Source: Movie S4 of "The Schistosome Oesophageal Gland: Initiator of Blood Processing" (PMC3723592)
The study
The authors use video, confocal and electron microscopy to study the esophagus of adult schistosomes, blood-dwelling parasitic worms, and the gland around its posterior half. The esophagus is a short muscular tube from the oral cavity to the gut, with an anterior and a posterior compartment.

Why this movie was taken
It is part of the description of feeding in live worms. A living adult male Schistosoma mansoni, recovered from a mouse 7 weeks after infection, was filmed at 37°C in culture medium with a dilute suspension of washed mouse erythrocytes. It is a single-panel, unstained brightfield view at high magnification (exact objective not stated for this movie) of the posterior esophagus; the caption places the incoming side at bottom left and the outgoing side at top right. The worm is not held still, so focus may shift. Feeding films were taken at 5-16 frames/s; the rate here is not given. The printed 'Field#' (986 to 1023) is a frame number, not a time. No scale bar is visible in the first and last frames.

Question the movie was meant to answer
What happens to ingested material in the posterior esophagus, and how do the contents and shape of the lumen behave over time?

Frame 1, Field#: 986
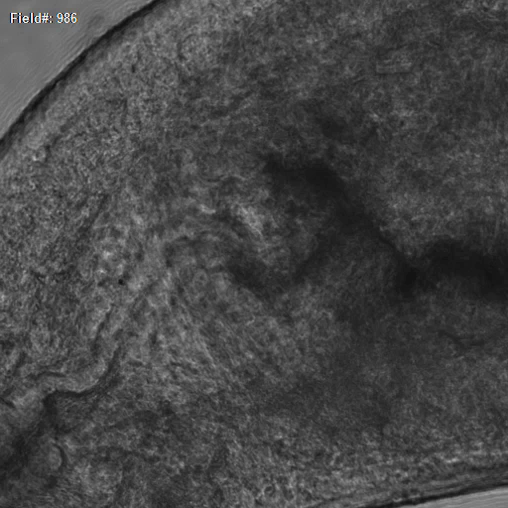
The posterior esophagus is the last muscular stretch before the gut of this blood-feeding worm. In other films of this species, peristalsis drives a blood bolus from the anterior compartment to the posterior one and on into the gut, and erythrocytes are lysed rapidly on entering the posterior compartment, where host leukocytes are tethered as a stationary plug (PMC4133383). Gland cells around it send vesicles through the syncytial lining, whose plates expand the surface more than 25-fold (PMC4269844). The movie asks what happens to material in this compartment and how its lumen behaves.

At this moment the posterior lumen probably already holds a mass. A sinuous dark line turns sharply at a shoulder on the incoming side and tapers to a closed tip toward the gut. Beneath it lies a wedge of streaked material, about three quarters as bright as the pale wall above, which a leukocyte plug could explain. The dark line may be fluid between this mass and the lining, although refraction could sharpen it. Behind the shoulder the incoming lumen looks darker and less distinct.

The pale, mottled patch beyond the tip is probably tissue lying between dark arms of the gut, whose heme pigment from earlier meals absorbs light strongly. No individual erythrocyte can be identified, and one still frame cannot show flow, lysis or contraction.

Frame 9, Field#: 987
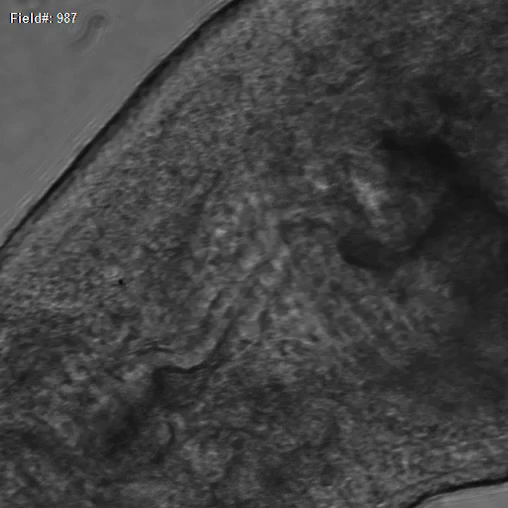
The worm's forebody has shifted as a unit, by body movement or a stage move, so most of this change is not transport along the esophagus. The body margin, the sinuous dark line along the posterior lumen and the pale mottled tissue beside the gut all move together in the outgoing direction and keep roughly their spacing. The streaked wedge under the line travels with it and keeps its shoulder and tapering tip, so its contents stay put. No bolus is visible entering from the incoming side.

One difference remains after allowing for that shift: the dark pocket beside the pale tissue is now denser, rounded and sharply bounded, and joins the dark band beyond. Pigmented gut fluid has probably been pressed into this pocket as the body wall or gut muscle squeezed, although a change in focal plane could sharpen it too. That continuity suggests the dark zones around the pale tissue belong to the gut, which curves around it. Erythrocyte lysis still cannot be judged.

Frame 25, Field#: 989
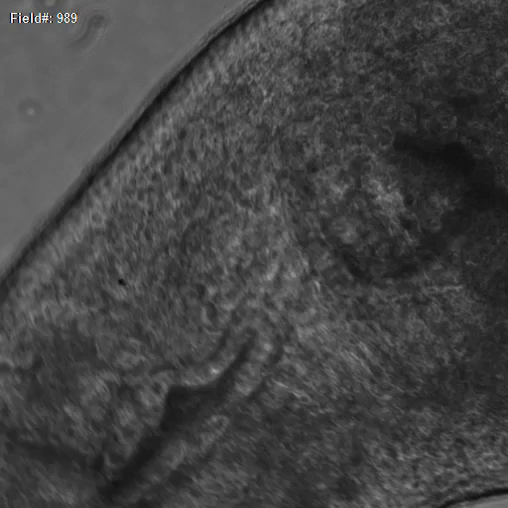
Dark fluid, probably ingested blood, enters the posterior esophagus. Its lumen is still filled with paler, streaked material until late in the interval, then darkens abruptly to about half the brightness of the flanking wall. A dark channel now runs from the shoulder back toward the incoming side. The lumen still tapers to a closed tip toward the gut, as expected if contents spread the lining while the wall ahead stays contracted. Such a sudden change fits muscular filling better than slow secretion, although motion blur and a focus change could exaggerate it.

In related work on schistosomes, incoming blood flows around a plug of tethered leukocytes in this compartment (PMC4498593). The streaked mass may therefore still be there, hidden by the darker fluid, but it cannot be followed here. The dark content may be packed erythrocytes or hemoglobin; no individual cells are resolved, so lysis remains unjudged.

Beyond the tip, the gut pocket had already thinned before the lumen darkened and has now almost faded. Its pigmented fluid probably drained back, unless the pocket left focus.

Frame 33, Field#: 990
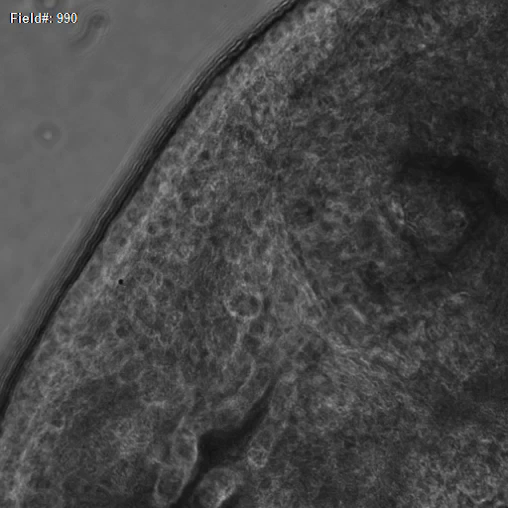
The posterior esophagus stays open and its contents darken further, to less than two fifths of the wall's brightness, without visibly advancing. The dark wedge has about the same length and shoulder as before and still ends in a closed tip toward the gut, so the wall ahead probably remains contracted. The lumen moved along with its surrounding tissue as the forebody shifted and turned slightly, so its displacement is not transport. Its edges are crisper at this focal level, which makes the filling less likely to be a focus effect, although the changed plane may contribute to the extra darkness.

The sharper view shows rounded lobes bulging against the lumen around and behind the shoulder, possibly folds of the wall or gland cell bodies. Smaller round profiles beneath the body surface are probably tegumental or parenchymal cell bodies. Between the lumen tip and gut, fine strands curve across the tissue and may be muscle fibres. The gut's pigmented band now arcs around paler tissue, through body bending or the focus change. The lumen contents look uniformly dark, without resolvable erythrocytes or streaks, but that cannot distinguish lysed blood from packed cells.

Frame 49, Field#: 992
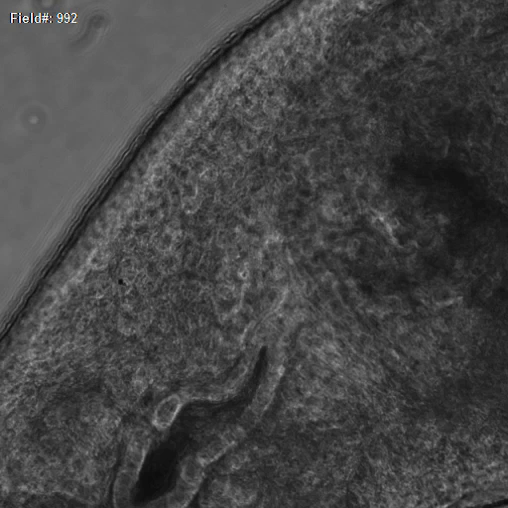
The posterior esophagus lightens behind its closed outlet while dark contents become densest on the incoming side. The chamber behind the shoulder has widened and is only about a third as bright as neighbouring tissue. It may be the anterior compartment, where erythrocytes gather before being passed on (PMC4269844), or the passage leading from it. Blood probably collects there as the wall relaxes, either newly swallowed or drawn back, although a changed focal level may reveal more of its width.

Meanwhile the stretch from shoulder to tip has regained some brightness and faint lengthwise streaks, with the darkest material along one wall and at the tip. That fits fluid thinning around a mass that occupies the lumen. The stretch keeps about the same length as the forebody carries it along, so nothing has visibly moved through the outlet.

Pale, lobed bands now flank the lumen, and faint lines continue past its tip, probably the closed esophageal wall leading to the gut. The rounded profile at the shoulder keeps its place, which favours a fold or wall cell over a swallowed cell. The gut's pigmented arc has blurred, probably through focus.

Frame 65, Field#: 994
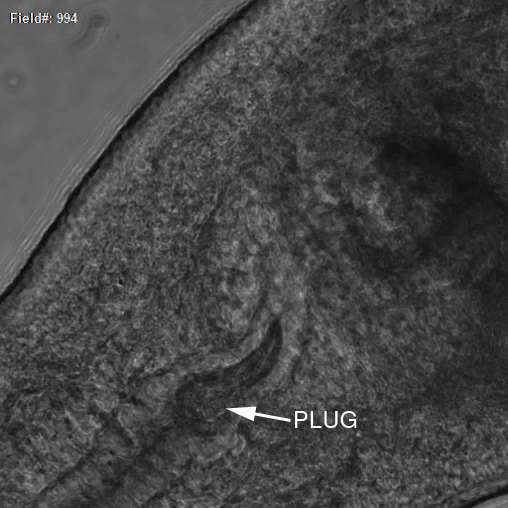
The posterior esophagus holds a plug, which the authors' label now marks between the shoulder and the tip. The plug is a granular, streaked mass that fills the lumen almost wall to wall, with darker content along its edge and at the tip. This material resembles the filling seen before the dark fluid arrived, in a wedge of similar shape and brightness, so the mass probably stayed in place while blood came in around it. Host leukocytes are known to be tethered in this compartment as a stationary plug (PMC4133383), so the mass is probably leukocytes, although no single cell is resolved.

Behind it, the chamber lost its dense contents early in the interval and now shows only a faint, narrow track. The wall there probably contracted and moved the fluid on or back toward the mouth, but the plug gains no matching darkness and the focus has changed, so the direction is unproven. The outlet toward the gut still looks closed. Lysis would also make packed blood paler, but no erythrocytes are resolved, so it remains unjudged.

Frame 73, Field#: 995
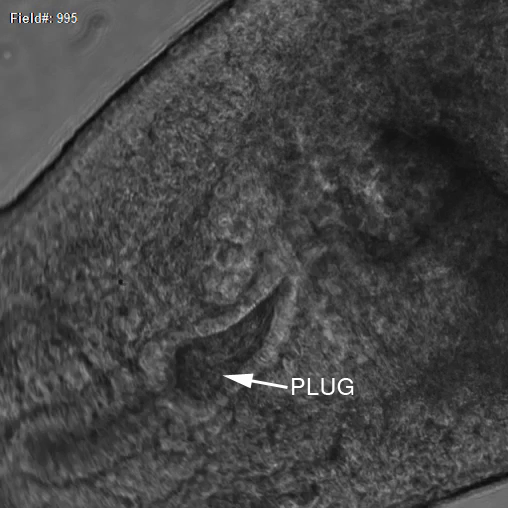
The posterior esophagus is dilating around its retained plug. The stretch from shoulder to tip has become a wider, slightly longer wedge, and its curved tip has straightened. The wall muscle probably relaxed or was stretched by incoming fluid, though the forebody's bending and a sharper focus also contribute. The granular plug still fills most of the lumen, with denser content at the shoulder and along the wall, so fluid is probably seeping around a mass that stays put. The tip remains closed.

On the incoming side, a dark, elongated lumen has reappeared, possibly holding a new bolus. The tissue there is motion-smeared while the plug region stays sharp, so the anterior end is moving faster.

The wall bands now have a crisp inner edge with fine cross-striations, possibly the lining's plates or muscle. Rounded profiles beside the wall may be gland cell bodies. Two pale bands diverge beyond the tip, probably where the closed outlet meets the gut. Erythrocyte lysis cannot be judged.

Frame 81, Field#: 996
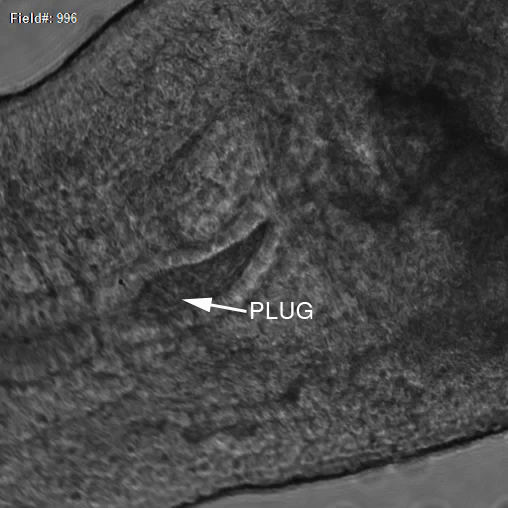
The posterior esophagus keeps its plug while the forebody swings and extends, so this interval mainly shows the worm's body muscle pulling on the tube. The incoming end moves farther than the outlet, and the outlet farther than the gut. The wall on the gland-cell side, which had turned sharply at the shoulder, now runs in as one smooth curve. The wedge is drawn out slightly, which fits longitudinal stretch better than new filling.

The granular, streaked plug stays in the lumen as the wall changes shape around it, supporting a mass that is retained rather than passing through. The dense content at the shoulder has faded, while thin darker zones remain along the wall and at the tip. Fluid may have been squeezed from the shoulder as it flattened, but a focus shift could do the same.

The tip remains closed. The darker lumen on the incoming side is still present but blurred, with no visible delivery into the plug chamber.

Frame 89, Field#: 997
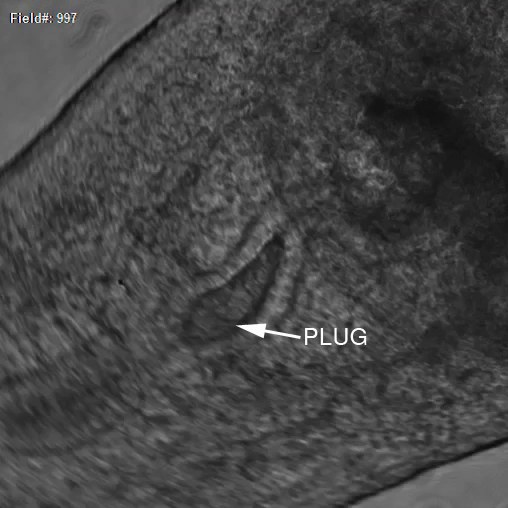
The worm's body muscle now bends the forebody sharply. The anterior end sweeps sideways while the gut hardly moves, so the posterior esophagus swings around a hinge near its outlet. The smooth wall on the gland-cell side kinks again at the shoulder, so the stretch I described last time has eased and was a passing effect of posture.

The plug travels with the tube and stays behind the closed tip. It now looks like a rounded, mottled mass, with a darker rim along the opposite wall and at the blunter tip. That rim probably holds fluid, perhaps hemoglobin or gland secretion, between the plug and the lining, although refraction at the wall could darken it. Rounded patches inside the plug hint at packed cells but cannot be identified as leukocytes.

Dark lines now border the outer faces of the pale wall bands, probably where the thick, folded lining meets muscle. Upstream, the dark lumen is motion-smeared, and no delivery to the plug is visible.

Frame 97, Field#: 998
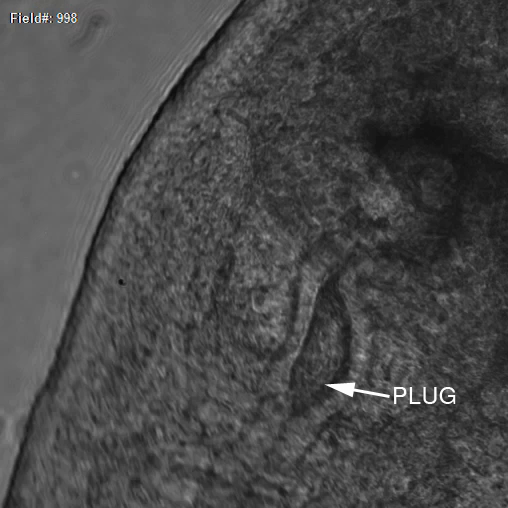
The posterior esophagus has swung farther around its outlet and been pushed closer to the gut, probably because the forebody's longitudinal muscle is bending and shortening the worm. The tube now lies at a steeper angle and much less tissue separates its tip from the pigmented gut, which itself has moved little.

The lumen has changed from a blunt wedge to a flask. The wall opposite the gland-cell side bows outward around the plug, while the outlet end narrows to a neck that a thin dark line continues toward the gut. This line is probably the collapsed outlet channel, newly in focus or just starting to open; no material is seen passing along it.

The plug stays in the wide part, with lengthwise streaks near the neck that suggest it is being moulded by the wall. The dark rim persists along the bowed wall, so fluid there remains plausible. Rounded profiles flanking the tube are probably gland cell bodies. The incoming lumen is no longer distinguishable, so refilling cannot be judged.

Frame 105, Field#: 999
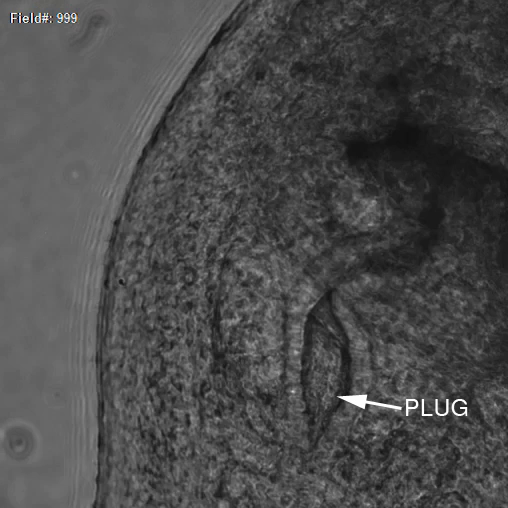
The posterior esophagus now holds its plug in a spindle-shaped chamber narrowed at both ends. The incoming end, previously indistinct, tapers to a point, so wall muscle is probably closed on both sides of the plug, though part of this end may simply have come into focus. The tube has turned to lie nearly parallel to the body margin as the forebody straightens, and its tip has drawn back from the gut. The dark line at the outlet is no longer distinct, which weakens the idea that it was opening.

The plug is a granular, streaked core with a dark rim now along both walls. This supports fluid around a loosely fitting mass, although refraction could still contribute. Oblique streaks mark its front end, leaving a small, smoother space before the tip. Fine cross-striations run through both pale wall bands, matching the lining's plates projecting toward the lumen better than muscle fibres. Neither plug transit nor erythrocyte lysis is visible.

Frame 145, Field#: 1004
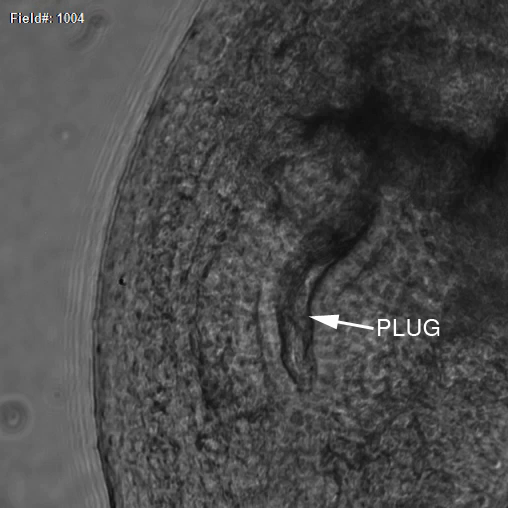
The posterior esophagus opens its outlet and moulds the plug into the passage toward the gut, the first clear change at this end. The spindle first narrows while its tip is still pinched. The tip then opens quickly into a curved channel continuous with the dark gut region, and the plug becomes a thin, pale, streaked strand reaching into the neck. Wall muscle around the chamber probably squeezes while the outlet relaxes, as in peristalsis, although stretch from the moving forebody may help. The channel follows the path of the faint line I discounted last time, which was therefore probably the collapsed outlet.

The plug does not visibly enter the gut. By the end the strand in the neck is shorter and fainter, and streaked material still occupies the chamber, whose incoming end is now blunt and drawn forward. It may have slipped back, or part may have passed unseen. Dark material near the gut could be expelled fluid or gut reflux. Erythrocyte lysis remains unjudged.

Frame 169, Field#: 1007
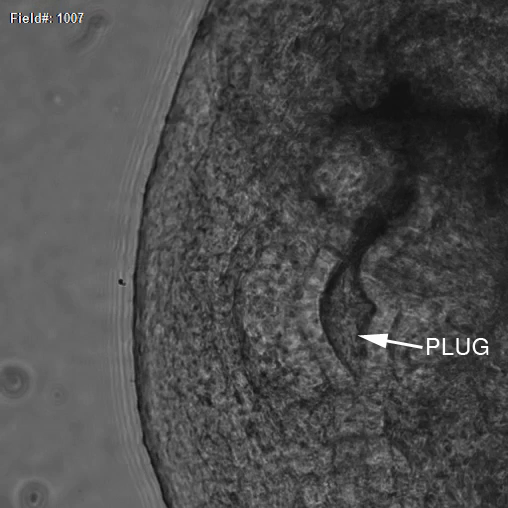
The posterior esophagus re-closes its outlet to a narrow neck and dilates around the plug, so passage toward the gut stalls with at least most of the mass retained. The pale strand first still reaches into the neck, then draws back as the chamber broadens from a slim tube into a bulging, asymmetric one, its outline growing by about a fifth. The outlet muscle has probably tightened while the chamber wall relaxes. The wall opposite the body margin now juts out at a sharp corner, perhaps a pocket between lining folds or a local stretch from the bending forebody.

The neck keeps a dark connection to the gut, and the chamber's granular contents look slightly darker and less streaked. Some gut fluid may have refluxed around the plug, although a focus shift could also darken it. The pale, cross-striated wall band stops abruptly at the neck, probably marking where the plated lining gives way to gut epithelium. The incoming end tapers to a closed point, with no new bolus visible.

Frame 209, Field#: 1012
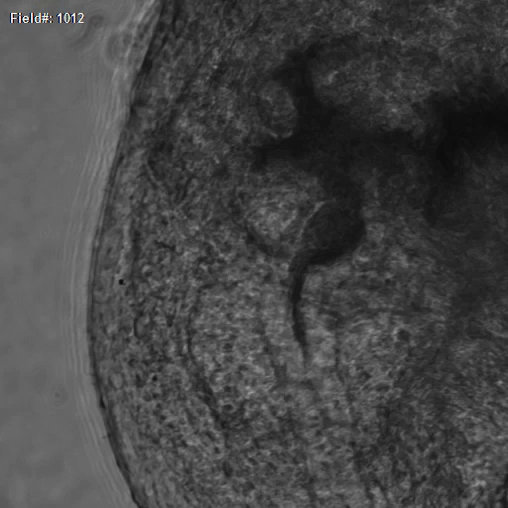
The posterior esophagus squeezes itself nearly empty, and the plug has probably passed into the gut. Loss and gain happen together: as the chamber first shrinks by about a quarter, the dark pocket just beyond the neck grows by about half and the neck widens. The chamber then keeps narrowing and shortening from its incoming end toward the outlet, to less than two fifths of its starting outline, and its side bulge flattens. The plug's pale, streaked material is drawn into the neck beside a darker stream, then is no longer visible, and the authors drop their label. This fits a contraction wave pushing contents into a relaxed outlet.

The plug cannot be followed inside the opaque gut fluid, so its arrival there is inferred; pigment flowing back over it could also hide it. The remaining lumen is a thin, dark, curved slit still joined to the sac, probably holding residual or refluxed fluid between closely apposed walls. Regurgitated gut fluid has been described as a thin dark line in the esophagus (PMC4133383), so reflux is a real alternative for the slit. Pale wall tissue now flanks it, with no new bolus visible upstream.

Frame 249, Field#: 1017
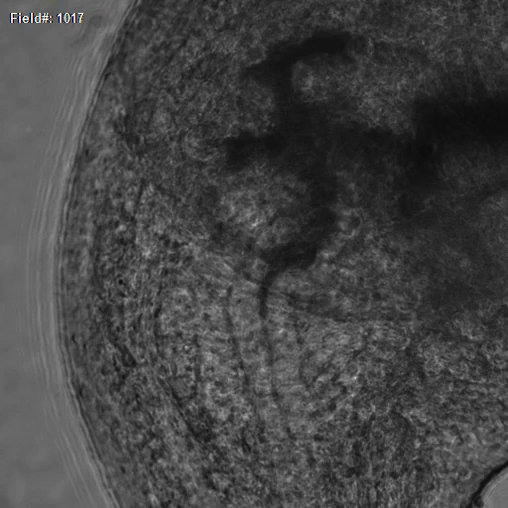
The posterior esophagus finishes emptying, and its walls close against each other from the incoming end toward the gut. The dark slit shortens and thins until only a short hook remains at the neck. A fine line continues upstream between two pale, cross-striated bands, probably the collapsed lumen between apposed plated linings. Darker lines along the bands' outer faces probably mark the muscle layer.

The gut sac beyond the neck also shrinks gradually, by about a third, to a narrow, irregular channel, while a more distant gut branch had already become longer and denser. Gut muscle has probably moved pigmented fluid deeper, although focus and tilt could alter both. No plug reappears in the closing lumen, which fits its having passed into the gut. The fluid left in the sac is just as opaque as before, however, so a plug inside it would stay hidden. The shrinking slit argues against continued reflux.

Granular tissue with small rounded profiles beside the closed tube is probably the esophageal gland's cell bodies; secretion itself is not visible. No new bolus arrives.

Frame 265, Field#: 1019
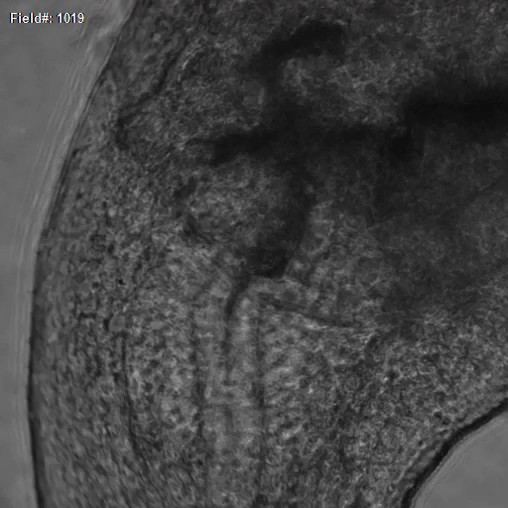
The posterior esophagus stays closed and empty while the body muscle straightens the forebody and swings it sideways around the gut junction. The tube, slightly oblique before, now runs almost straight toward the gut and bends only at the neck. Its two pale bands press together along a faint, uneven central line, and coarse cross-striations reach across them, which supports plate-bearing linings folded against each other. Sharper focus also helps reveal these.

Granular tissue packed with small rounded profiles flanks both sides of the tube. On the side toward the near body margin, a distinct dark line encloses it; on the other, a line runs outward from the neck. These probably outline the esophageal gland, ending where the gut begins.

The dark hook at the neck persists, and the gut pocket beyond has become somewhat fuller and rounder. Gut fluid has probably been pushed back against the neck by body bending, but it does not visibly refill the esophagus. No plug returns and no new bolus arrives.

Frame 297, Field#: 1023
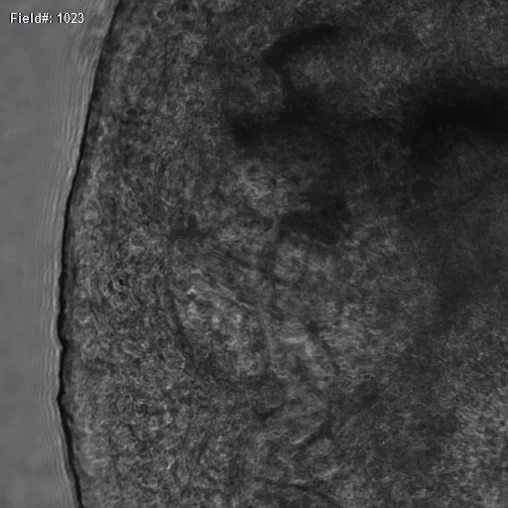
The worm's forebody now shortens and thickens, probably by longitudinal muscle contraction, and the empty posterior esophagus buckles with it. The tube first tilts away from the near body margin, then curves, and by the end only short, oblique pieces of its pale wall can be followed. Meanwhile the near margin develops small puckers, as expected when the tegument slackens over a shortening body, and the opposite margin moves out of view. Changing focus and tilt also contribute to the loss of wall detail.

The granular tissue beside the tube is squeezed from a long strip into a compact oval, still bounded by the same dark line. That it deforms as a unit supports reading it as esophageal gland.

The dark hook at the neck persists for most of the interval, then fades to a faint line, while the gut pocket beyond broadens and becomes irregular but stays as dark as before. Residual fluid has probably been pushed into this pocket as the body shortened, or the neck has left focus. No plug returns and no new bolus is visible, so the movie ends with retained contents apparently cleared from the esophagus, but erythrocyte lysis never directly resolved.

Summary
The posterior esophagus works as a processing chamber between swallowing and the gut. Muscle moves its contents, plate-bearing lining faces the lumen, and gland tissue surrounds it. In other work on these worms, erythrocytes are lysed on entering it and host leukocytes form a stationary plug here (PMC4133383).

At Field# 986–988 the lumen already holds streaked material with a dark edge. At 989–992 dark fluid, probably blood, fills the lumen behind a closed outlet, deepening to 990 and then thinning while the incoming chamber is densest at 991–992. By 993–994 the streaked material is visible again with its earlier brightness, and the authors label it a plug. From 994 to 999 it stays in place while the forebody bends and the lumen passes from wedge to flask to spindle. The outlet opens at 1001 and plug material is drawn into the neck. By 1007 the neck is narrow and the chamber bulges around retained contents. From 1008 the chamber shrinks as the gut pocket beyond it swells, and by 1011–1012 it is nearly empty. Its walls are closed by 1017–1019, and the empty tube buckles as the worm shortens by 1023.

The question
The movie answers this partly. It shows contents retained as a plug through 1007, probably from the start, with dark fluid coming and going around it. The lumen fills, distends, opens toward the gut, renarrows and collapses. The matching loss from the chamber and gain beyond it at 1007–1009 fits muscular expulsion, although body bending and focus changes contribute.

Passage into the gut is inferred: the plug is gone from the lumen by 1011 and does not return through 1023, but it cannot be followed in the opaque gut fluid. Earlier work calls the plug stationary, with blood flowing round it (PMC4498593), yet damaged leukocytes also reach the gut (PMC4671649), so occasional release would fit both. No frame resolves erythrocytes or their lysis, identifies the plug's cells, or shows secretion. The record has only 38 distinct images. If they are consecutive and were taken at the 5–16 frames/s used for feeding films, the whole sequence lasts about 2–7 seconds and the final emptying (1007–1011) less than one, but the rate for this film is not given.

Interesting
1. The outlet may act as a sphincter. It stays closed through 1000, opens at 1001, is narrow at 1007, then the chamber empties. I am moderately confident of the gating, less so of a dedicated muscle. Phalloidin staining of the junction, plus timed high-speed films with muscle-active drugs, could test this.

2. Gut fluid may reflux into the chamber. At 1007 dark fluid connects the neck to the gut while the contents darken slightly, so gut proteases might reach the plug. Regurgitation in these worms is known to send a thin dark line of gut fluid up the esophagus (PMC4133383), and the slit left by 1012 could be a little of this. My confidence is low, since focus or expelled fluid could explain both. Worms preloaded with a fluorescent gut tracer, then filmed during plug release, would show any backflow.

3. Body movement may help work the plug. The chamber changes shape as the forebody bends (996–999), and the bounded, gland-like tissue beside the tube is compressed as a unit at 1023, perhaps aiding mixing or secretion. The deformation is clear; its function is a guess. Comparing gently restrained with free worms, while tracking the plug and labelled gland secretion, would test it.

